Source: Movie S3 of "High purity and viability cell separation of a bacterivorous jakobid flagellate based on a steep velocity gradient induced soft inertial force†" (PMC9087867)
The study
The authors build a microfluidic chip meant to sort cells by size, and test it on synthetic beads and on a culture of the jakobid flagellate Seculamonas ecuadoriensis, fed live Klebsiella bacteria. The sample stream runs between two sheath flows that differ in speed and viscosity.

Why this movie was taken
To record where objects travel in the broadened segment after the narrow main channel. For S3, beads of 1.0 µm ("small particles") and 9.9 µm ("large particle") were mixed with jakobid cells (roughly ellipsoidal, about 14.7 by 6.4 µm at rest). No genotype or drug treatment is given. The beads are fluorescent, but this is a single greyscale high-speed view, so colour reports nothing. Printed labels name particle types; the meaning of the dashed lines is not stated. Playback is 500 times slowed; no clock or frame interval is given. Scale bar 100 µm.

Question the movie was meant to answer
What lateral position does each type of object take across the channel, and how variable is it?

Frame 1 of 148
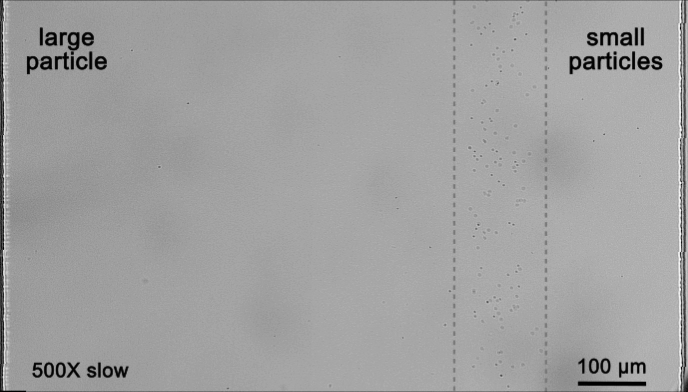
The system is a mixed suspension carried through a microchannel: 1.0 µm beads, 9.9 µm beads and living cells of the jakobid *Seculamonas*. A jakobid is a small flagellate that normally uses its two flagella to draw bacteria into a ventral feeding groove. Here the imposed flow probably far outpaces its swimming, so its path should depend mainly on its size, shape and deformability. In channels like this, inertial lift generally rises steeply with particle size. Large bodies can therefore cross streamlines while micrometre-sized ones largely follow the fluid that brought them, and widening the channel spreads small differences in position apart. The rigid large bead gives a spherical reference; an elongated, perhaps deformable cell that can tumble may be less uniform in position.

At this moment only the small size class is clearly present. More than a hundred tiny bodies run in a band roughly 90 µm wide within a channel about 1 mm across, almost all between the dashed lines, which suggests they remain in the sample stream. A few similar specks lie outside it; a single frame cannot tell marks fixed to the chip or optics from stray beads, *Klebsiella* carried over from the culture, or debris in the flow. No 9.9 µm bead or jakobid is recognisable yet, so their positions remain untested.

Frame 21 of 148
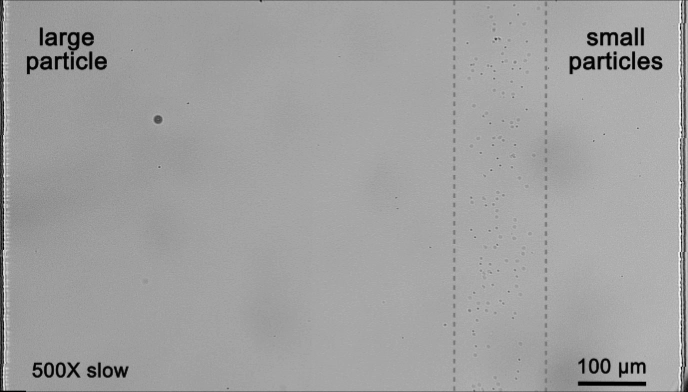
A large body has now been carried in on its own path, well separated from the small beads. It is probably a 9.9 µm bead: it looks round and evenly dark, although a rounded-up jakobid could look similar and its apparent width, about 12 µm, is slightly above nominal. It travels about 230 µm from the far sidewall, roughly half a millimetre across the channel from the 1.0 µm stream. Over about 175 µm downstream it shows no sideways drift, so its displacement must have arisen upstream, probably through size-dependent lift in the narrow channel, with the widening then amplifying the gap.

Nearly all the small beads keep to their band, including one darker speck, perhaps a clump, that advances about as fast as the large body. Most specks outside the band stay fixed while particles pass, so they are stuck material or marks in the optics. One faint speck is carried along only about 40 µm from the far sidewall, nearly 20% faster than the large body. Fluid that close to the wall is therefore not slow, so differences in speed here probably reflect depth in the channel more than distance from the sidewalls. One large object cannot show variability, and no elongated jakobid is recognisable yet.

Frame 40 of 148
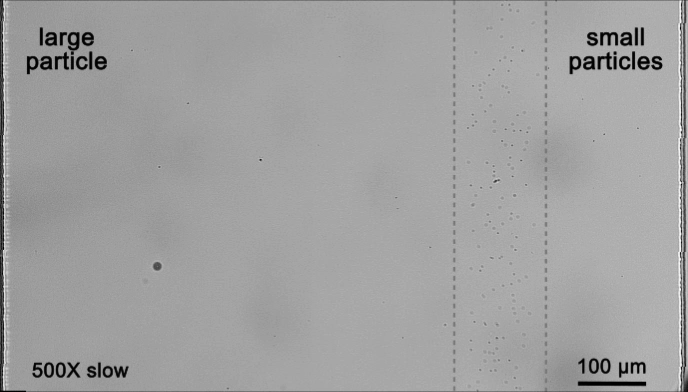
The flow now carries a third, small dark object on a line between the large body's path and the 1.0 µm stream. It enters about 380 µm from the far sidewall and travels about 235 µm downstream without drifting sideways. Its dark core is only about 3 µm across, too small for a typical jakobid. The core's outline and darkness flicker, and it speeds up and slows down by about 10% in a repeating cycle of roughly 15 frames, while the large body moves at constant speed. The flow is therefore steady and the object is probably turning in shear. The core swings about 3 µm ahead of and behind its average position, so it probably sits off-centre on a larger, nearly transparent body: a bead clump, bacterial aggregate or debris whose effective size exceeds the visible core. Weaker lift than on the large body could place it there, but entering at a different height or from a contaminated sheath stream could too.

The large body advances about 215 µm in a straight line, stays nearly round and shows no tumbling, which strengthens the 9.9 µm bead reading without excluding a rounded cell. In the small-bead stream, the dark clump also turns as it moves but stays in line. Lateral sorting therefore seems essentially finished here. No clear jakobid has appeared.

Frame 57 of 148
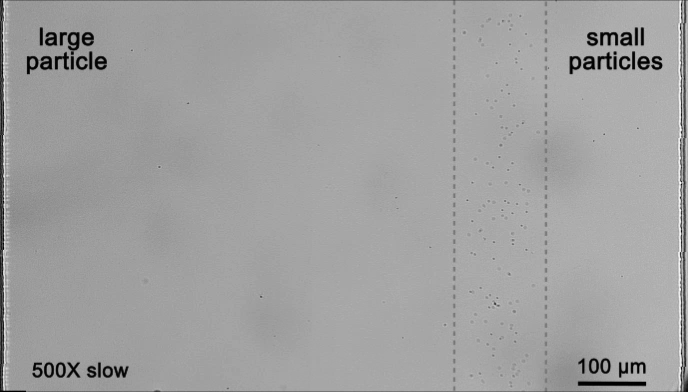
Flow carries the large body out of view on the same straight path, so its position across the channel is set before this segment. It moves about 190 µm and is only just leaving at the far edge, without measurable sideways drift. It stays round throughout, with a small pale centre and thin bright rim as expected of a refractile sphere. This further favours a 9.9 µm bead over a jakobid, which should more often show an elongated or changing outline.

The intermediate object also holds its line while its outline flickers and its speed again rises and falls, which fits continued turning in shear. It covers about 200 µm, slightly more than the large body and the clump among the 1.0 µm beads (about 180 µm). It probably rides at a depth where fluid is slightly faster; the speck seen earlier close to the sidewall moved faster still, so distance from the sidewalls is a poorer explanation.

The small beads remain within their band. No second large body or clear jakobid has appeared, so variability in either remains untested.

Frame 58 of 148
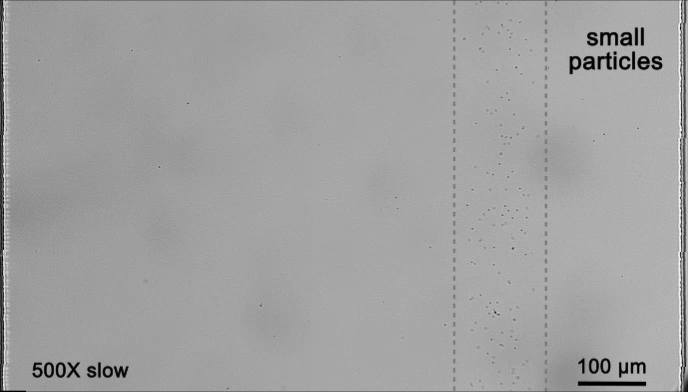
The large body has now left the segment, and the authors' "large particle" label disappears with it. The label therefore seems to have tracked this object, strongly supporting a 9.9 µm bead rather than a rounded jakobid. Its complete passage gives one position, about 230 µm from the far sidewall, but no measure of spread.

The rest of the suspension simply moves on with the flow. The 1.0 µm beads stay in the same band, most advancing roughly 7–15 µm, as expected if drag holds them to their streamlines at different depths. The intermediate object and the bead-stream clump each cover about 13 µm, so for this one frame the intermediate object has no lead; it is in the slow part of its turning cycle. A speck near the far sidewall lies where the label had been, so it was probably just uncovered; one frame cannot show whether it is carried by the flow or stuck. No jakobid is recognisable, so the cells' lateral position remains untested.

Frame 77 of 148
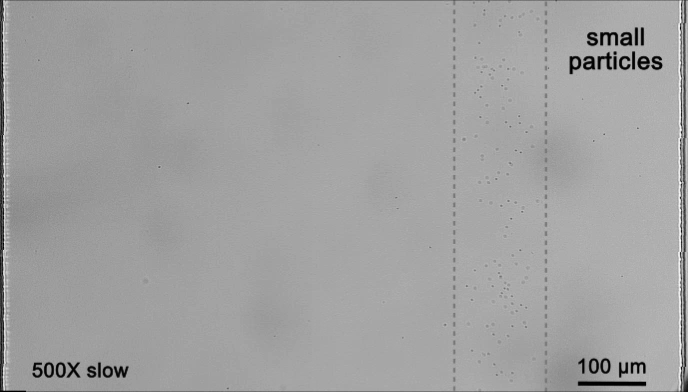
The suspension carries two odd bodies out of the segment, leaving the stream of 1.0 µm beads and only faint stray specks outside it. The intermediate object and the bead-stream clump both reach the downstream edge about halfway through the interval, still on their original lines. The intermediate object stays slightly ahead in average speed, about 10% faster, so its lateral position also seems to have been fixed upstream.

New 1.0 µm beads replace those that leave, in an uneven train, yet they stay between the dashed lines. That is expected if lift on such small particles is too weak to move them off the streamlines they entered on. Some look sharp and others pale and broader, so the beads probably lie at several depths while sharing one lateral band.

The speck uncovered near the far sidewall has not moved, so it is stuck, not flowing. A barely visible speck does cross mid-channel, and as the interval ends two more enter, one about 410 µm and one about 40 µm from the far sidewall. No second large bead or recognisable jakobid enters; large-bead spread and cell position remain unmeasured.

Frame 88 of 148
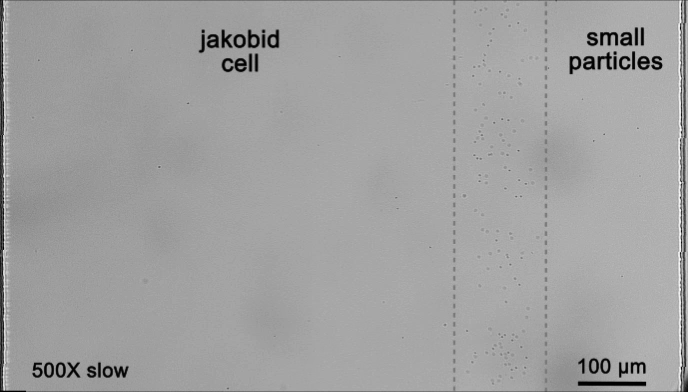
The flow now brings two faint specks down well outside the 1.0 µm stream. One runs mid-channel and travels about 150 µm straight downstream, roughly 410 µm from the far sidewall and close to the intermediate object's earlier line. The other keeps pace only about 40 µm from that wall. Both are much fainter than the intermediate object's core, and the mid-channel one appears no wider than a sharply focused 1.0 µm bead. Lift should be weak at that size, so stray beads, bacteria or debris already in a sheath stream are more plausible, and the intermediate object's position need not reflect size either. The mid-channel speck advances about half as fast again as a typical 1.0 µm bead. Because the near-wall speck is almost as quick, depth rather than distance from the sidewalls probably sets these speeds, and could explain the intermediate object's lead too.

The authors now mark a jakobid cell, but no cell-sized body is recognisable. The mid-channel speck looks too small and entered before the label, so the cell is probably just about to enter. Its lateral position cannot be read from the label.

The 1.0 µm beads advance in uneven groups within their band, as expected if drag dominates lift at that size.

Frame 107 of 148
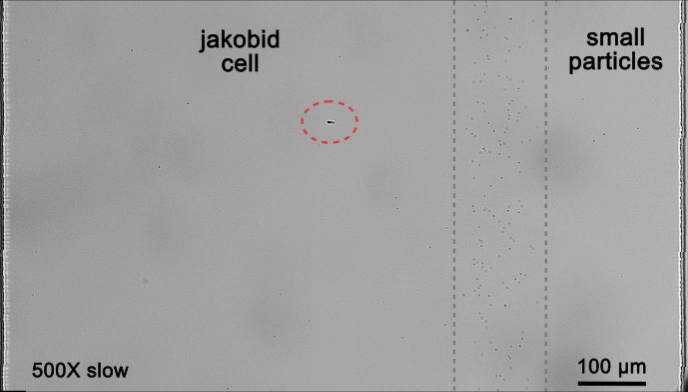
The flow has now delivered the first recognisable jakobid, and it travels apart from both bead classes. The authors' dashed ellipse follows this body from its entry, so its identity does not rest on shape alone. The cell, about 10–12 µm long and narrower across, moves about 175 µm downstream. It stays about 480 µm from the far sidewall, roughly 250 µm from both the middle of the 1.0 µm stream and the large bead's line. It shows no sideways drift, so its position was also set upstream. Why it lies short of the large bead is open: its width is below the bead's diameter, but in other microchannels the longest dimension sets the equilibrium position of many elongated particles (PMC8000912), and deformability or a different starting position could also contribute.

The cell holds its long axis across the flow, with no end-over-end tumbling. It enters bent, with one end curved upstream, then straightens, and that end begins to curve downstream as it slows by about 10%. Shear across the channel depth could roll it about its long axis in this way. It outpaces nearly all the 1.0 µm beads, more likely by riding faster fluid than by swimming.

The smaller intermediate object lay farther from the bead stream than this cell, so size alone does not order every body. One cell gives no measure of spread.

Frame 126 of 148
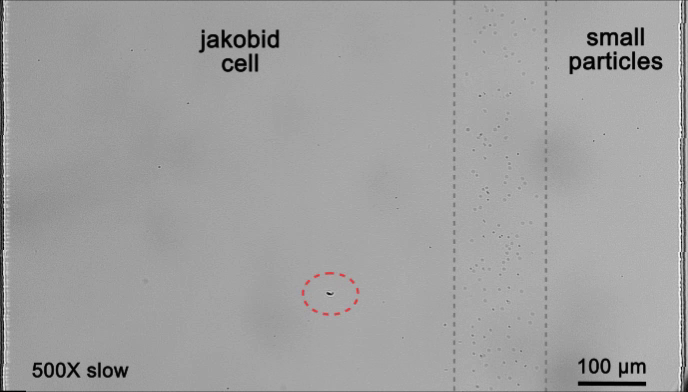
The jakobid is carried straight along mid-channel, and its changing outline suggests that the flow is rolling it. It covers about 250 µm while staying roughly 480 µm from the far sidewall, with no measurable sideways drift, so this segment only displays a position fixed upstream.

The cell's long axis remains across the flow, but its slight bend reverses: one end first curves downstream, then the body straightens, and later that end curves upstream. A bean-shaped jakobid rolling about its long axis would do this, and shear across the channel depth could drive it. Active bending or flagella beside the body are possible, but the interval is probably only milliseconds long in real time, leaving little room for either.

The cell moves about 15–20% faster than the large bead did, supporting faster fluid along its path if flow is steady. The 1.0 µm beads keep to their band. No second jakobid enters, so spread among cells remains unmeasured.

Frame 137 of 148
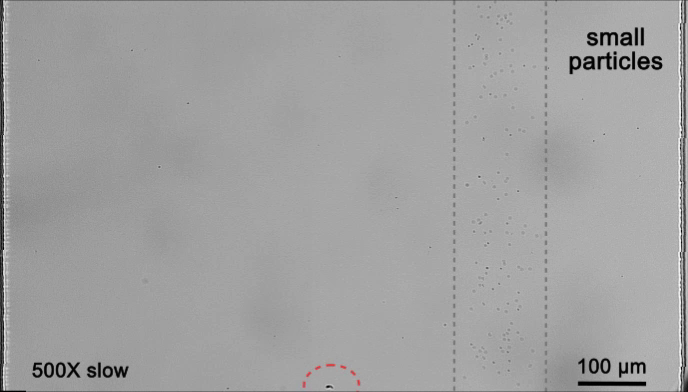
The flow has brought the jakobid to the downstream edge on its original mid-channel line, so nearly its whole passage shows no sideways migration. It covers about 135 µm, still roughly 480 µm from the far sidewall. Its long axis stays across the flow while its bend straightens again and one end swings from upstream to downstream, consistent with continued rolling rather than end-over-end tumbling. The cell slows by about 10% as this happens, just as it did when the bend reversed the same way before. Speed and shape therefore change together with a cycle of about 26 frames, as expected of a curved, fairly rigid body rolling in shear.

Over the same interval, dark clumps in the 1.0 µm stream advance only about 115 µm. This simultaneous comparison strengthens the idea that the cell rides faster fluid, without having to assume steady flow. At an ordinary playback rate, gaining 20 µm in about a millisecond would be far too fast for flagellar swimming, and a roll taking about 2 ms would be far too fast for active bending.

The cell thus lies between the small beads and the large bead, as size-dependent lift upstream would predict. But with one cell and one large bead, this shows an order, not its variability.

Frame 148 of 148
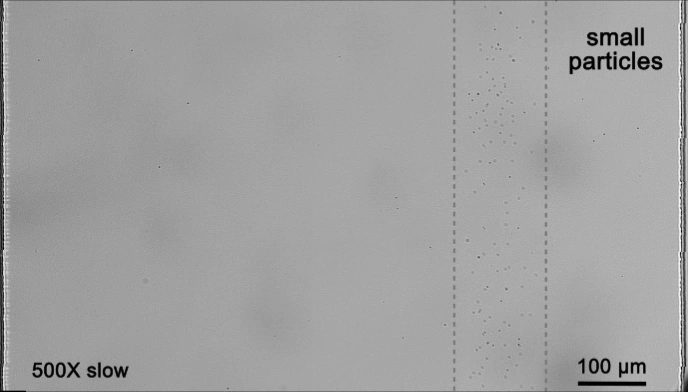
The jakobid is carried out of the segment soon after the interval begins, leaving only the 1.0 µm beads in motion. These beads reveal shear that earlier notes could only suppose. A sharp, dark bead or small clump starts behind a paler, broader neighbour less than 20 µm to its side, overtakes it, and ends about 25 µm ahead. It covers roughly 115 µm against 80 µm, and neither drifts sideways. Such close neighbours probably differ in depth, with the blurred one nearer the floor or roof, where fluid is slower. Shear across the depth could have rolled the jakobid, and depth alone could explain its speed lead.

The dark body's pace matches that of the bead clumps in the previous interval, so flow seems steady. Despite unequal speeds, the beads share one lateral band about 90 µm wide. The movie therefore shows spread for small beads, but only one position each for the large bead and the jakobid.

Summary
The chip carries a mixed suspension in which drag moves everything downstream. Size-dependent lift in the narrow channel upstream, not filmed here, probably pushes larger bodies across streamlines, and the widening then spreads the separated paths. The 1.0 µm beads stay in one band about 90 µm wide throughout (frames 1–148), though neighbours travel at different speeds, probably at different depths. A round body, almost certainly the 9.9 µm bead, enters at frame 5, crosses about 230 µm from the far sidewall and is gone by frame 58. A smaller unidentified body follows a line about 380 µm from that wall (frames 21–68), turning as it goes. A few faint specks flow at about 40, 410 and 480 µm. One jakobid, marked by the authors' ellipse, enters at frame 94, passes at about 480 µm while apparently rolling, and is gone by frame 138. None of these tracked bodies drifts measurably sideways. No clock is given; at an ordinary playback rate of 25–30 frames per second, the movie would span about 10–12 ms, too short for swimming to matter.

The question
The movie answers this partly. Position differs clearly by type: the large bead lies about 230 µm from the far sidewall (frames 5–57), the jakobid about 480 µm (frames 94–137), and the 1.0 µm beads around 730 µm (all frames). This order fits upstream lift increasing with effective size, but the movie does not show the lift acting. Variability is visible only for the small beads, which span about 90 µm. With one large bead and one cell, the steadiness of each path shows that it no longer migrates here, not how reproducible its position is. In the paper's movie near the outlets (S2), two successive large particles follow paths within about 1 µm of each other, so rigid large particles can be very reproducible within a run. Whether jakobids scatter more remains untested.

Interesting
1. The jakobid keeps its long axis across the flow while its bend reverses and its speed varies by about 5% either way, both with a cycle of about 26 frames (frames 94–137). A curved, fairly rigid cell rolling in shear would do this; I am fairly confident. At ordinary playback one cycle takes about 2 ms, too fast for active bending. Fixed cells and higher magnification would test it.

2. The jakobid, though nominally longer than the 9.9 µm bead, is displaced less. In other microchannels the longest dimension usually sets an elongated particle's equilibrium position (PMC8000912), which would predict the reverse. Rolling about its long axis may make its narrow width count instead, or softness or entry position may matter. This is tentative, from one cell. Fixed and live cells, measured individually beside 6 and 10 µm beads, would test it.

3. The unidentified body, with a dark core of only about 3 µm, lay farther from the small-bead stream than the jakobid (frames 21–68). Its core swings about 3 µm back and forth every 15 frames or so, so it probably sits off-centre on a larger, faint body. A *Klebsiella* aggregate could contaminate a sorted cell fraction, but similar small dark bodies also flow far from the small-bead stream in the paper's S1 and S2 movies, which are described without cells. Debris or bead clumps are therefore at least as likely; confidence is low. Labelling the bacteria, running cell-free controls and culturing the outlets would help.

